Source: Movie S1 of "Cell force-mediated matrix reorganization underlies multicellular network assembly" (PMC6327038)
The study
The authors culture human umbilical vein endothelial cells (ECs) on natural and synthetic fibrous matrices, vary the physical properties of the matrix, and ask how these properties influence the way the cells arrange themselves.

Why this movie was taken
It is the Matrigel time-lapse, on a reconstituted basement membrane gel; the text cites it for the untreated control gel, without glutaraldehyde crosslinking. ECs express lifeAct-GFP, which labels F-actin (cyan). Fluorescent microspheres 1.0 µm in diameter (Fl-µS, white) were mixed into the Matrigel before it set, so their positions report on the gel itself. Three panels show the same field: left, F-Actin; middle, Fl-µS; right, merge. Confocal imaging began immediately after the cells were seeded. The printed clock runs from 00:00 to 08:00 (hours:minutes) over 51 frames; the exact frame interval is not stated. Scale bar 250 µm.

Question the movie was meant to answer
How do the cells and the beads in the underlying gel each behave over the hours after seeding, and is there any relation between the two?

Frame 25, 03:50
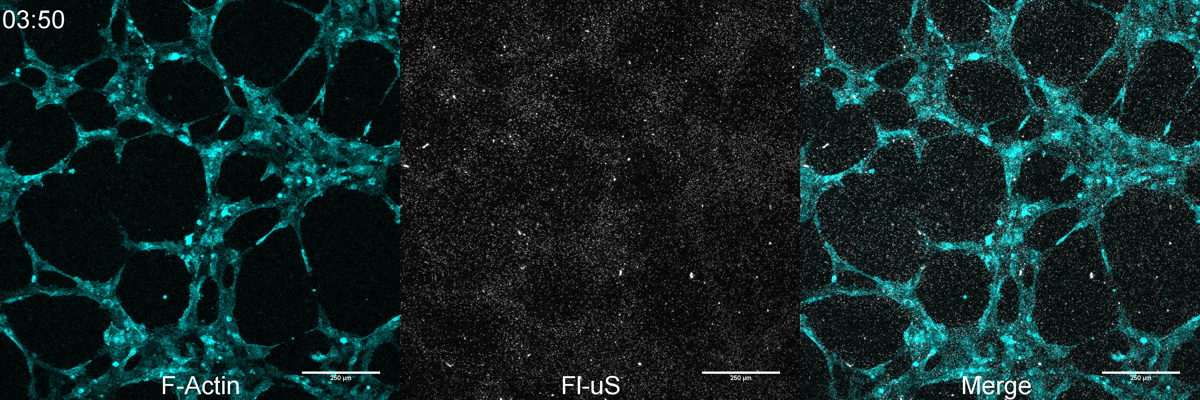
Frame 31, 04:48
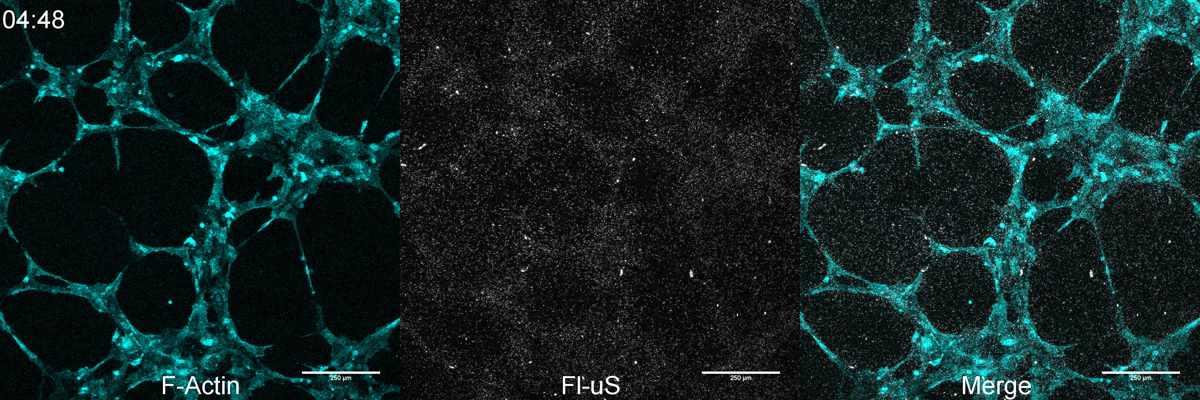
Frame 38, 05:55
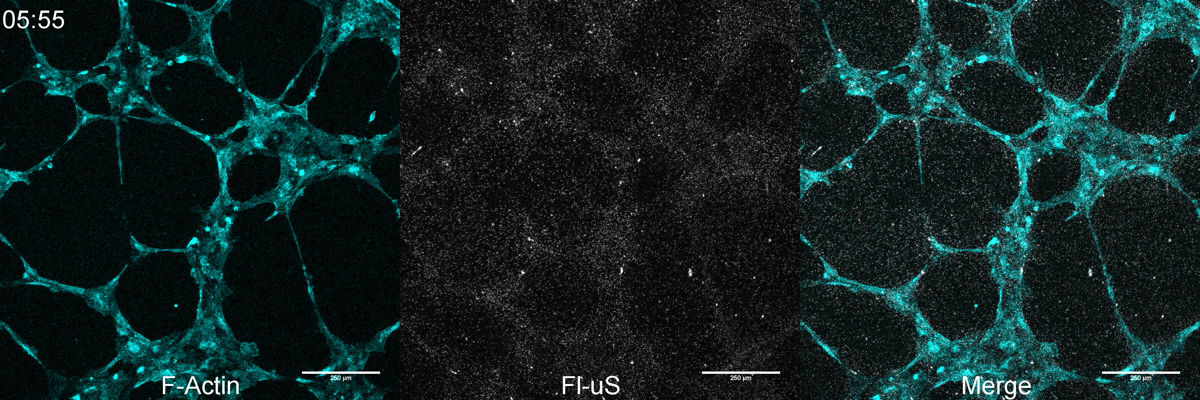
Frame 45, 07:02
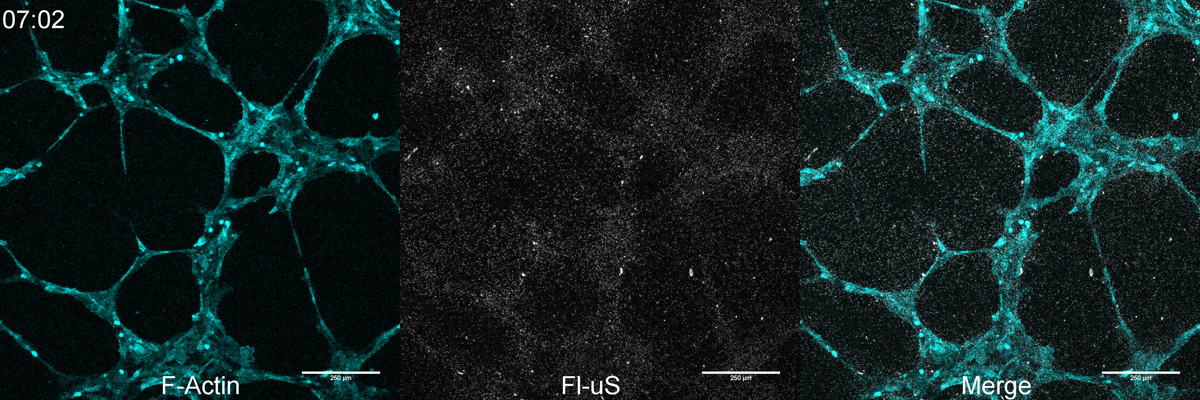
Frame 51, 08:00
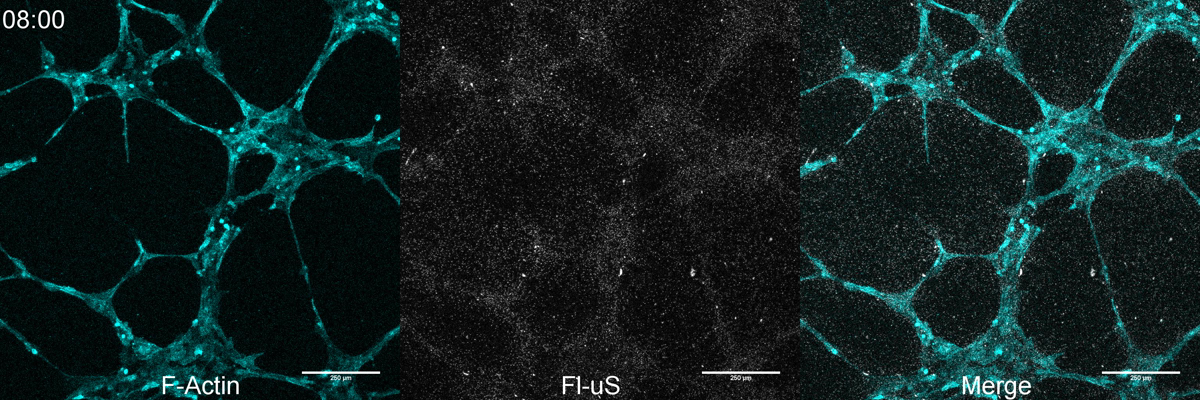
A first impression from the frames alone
A Y-shaped node has one arm that ends in open gel, so the gel may supply the third pull. Seen: two arms of this node are cell strands, one to the central cluster and one to the lower-left node. The third is a short stub pointing into the left gap, tipped by a bright bead clump with a diffuse fan of beads and faint actin beyond it. No cell strand is seen at the far end, yet the node stays drawn out toward the gap for hours. Established: a junction pulled by two taut strands would move to straighten them unless something opposes it. Inference: the stub is probably anchored to strained gel, making the gel a load-bearing part of the network. A very thin process too dim to see is the main alternative.

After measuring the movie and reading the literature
A network corner held bent beside open gel
In one of one such corners examined, a network of blood-vessel cells stays bent for hours where a faint cell process reaches into bare gel and the gel is drawn towards it, but no force was measured and the gel seems to yield rather than act as a stretched spring.

What cannot be decided comes first. No force was measured, nothing was cut, and there is no second movie of untreated Matrigel. All claims concern 1 node in 1 movie; 0 of 4 other movies can show it again.

The node is real. Two strands meet at 126-140° in frames 34-51, and a third arm points into the large left gap. Traced without the stub, the path bends by 41-48°. I then asked how often thin strands bend that much with no branch: 0 of 21, 0 of 22 and 2 of 26 segments in three time windows. So the bend goes with the third arm. This does not show that the arm carries load: a cell with three processes has this shape anyway.

The third arm is cellular for longer than first thought. A faint process runs about 140 µm into the gap and fades to background without meeting another cell. Bead bleed-through is too weak to make it.

The gel responds near the stub, but late. In frames 36-51 beads within 45 px ahead of it move in at about 6-13 µm/h. Before frame 36, beads further ahead moved away from it. Bead density at the tip rises 1.45-fold; at the other free-ended spike it falls to 0.55, so 1 of 2 free ends gathers beads.

The node is not held still. It creeps about 18 µm roughly along the direction its two strands would pull, and the clump travels about 147 µm in all. In Fig 1f, after the cells were lysed, the bead fan stays nearly in place: about 10 µm of shift by eye, with similar error. A gel stretched like a spring should have recoiled more. A gripped gel that yields and compacts fits better (inference). Friction under the strands remains a live rival.

One tempting test failed. The right arm loses visible actin in frames 33-34 and node motion pauses about then, but only 1 of 2 lapse steps paused and 8 of 9 pauses fall elsewhere. I do not rely on it, despite a detrended correlation of 0.35.

The source paper reports traction, recruitment and permanent deformation of Matrigel, and Fig 1f includes this node without comment in the passages read. The nearest other paper opened, PMC6834294, models contractile networks on yielding Matrigel with no pull from empty areas. What is left is one measured example of an arm that ends in gel. The S3a image could not be opened.

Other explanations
1. Friction and adhesion along the strands hold the shape and the stub carries little (about 25%). For: the strands lie on gel, and no clear recoil followed the visible lapse of the right arm. Against: bends of 40° or more are rare without a branch. But that control also fits simple geometry: a cell body with three processes makes a bend whether or not the third carries load.
2. Strained elastic gel as a lasting spring, the first reader's view (about 10%). For: gel inflow and lasting bend. Against: clump and node keep creeping; post-lysis shift read by eye is about 10 µm, with about ±10 µm reading error, against 147 µm of travel.
3. A complete hidden process across the gap (about 7%). For: the label can be dim. Against: signal falls to background at about 140 µm; an unlabelled cell cannot be excluded.
4. Bead bleed-through or display effect makes the faint line (about 3%). Against: checks.

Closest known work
Nearest: PMC6327038 (opened in passages, the source), same field, with matrix recruitment and permanent deformation reported and shown.
PMC6834294 (opened in passages): contractile cells remodel a cell-Matrigel layer into a network; hole-rim tension balances the bulk with no force from the empty area, and the substrate has visco-elastic Maxwell elements. Same: contractile network on yielding Matrigel. Differs: no free arm gripping the empty side in passages read.
PMC4133044 (opened in passages): model with traction concentrated at pseudopod tips and stretch lines bridging gaps; cites Vernon and Sage for matrix ribbons radiating from ECs on Matrigel. Differs: simulation.
Seen only as search hits, not opened: PMC4527825, PMC11711618.
Left as new: one documented junction with a free-ended arm that ends in gel, with its bend, creep and local gel inflow measured.

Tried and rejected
- Right-arm lapse as a natural cut: withdrawn as evidence. One event (frames 33-34). The step into frame 33 still moved 0.86 px and the step into 34 moved 0, so 1 of 2 lapse steps paused; 9 steps in frames 22-51 have clump motion <=0.2 px and 8 of 9 fall outside the lapse. Detrended correlation of arm brightness with node motion is 0.35 (p 0.03 by circular shift, few shifts; 0.56 in frames 25-42), with comparison patches at p 0.12-0.76; chosen after seeing the data.
- Raw correlations of 0.55-0.87 share a downward trend.
- First null for the faint process crossed cells; replaced by rotated rays.
- Skeleton node positions in frames 28-33 jump and were not used.
- Free-end counts from the skeleton vary with frame window (7-15) and include breaks, so no rate of free arms is claimed.
- No pixel data for the post-lysis panel; recoil read by eye.

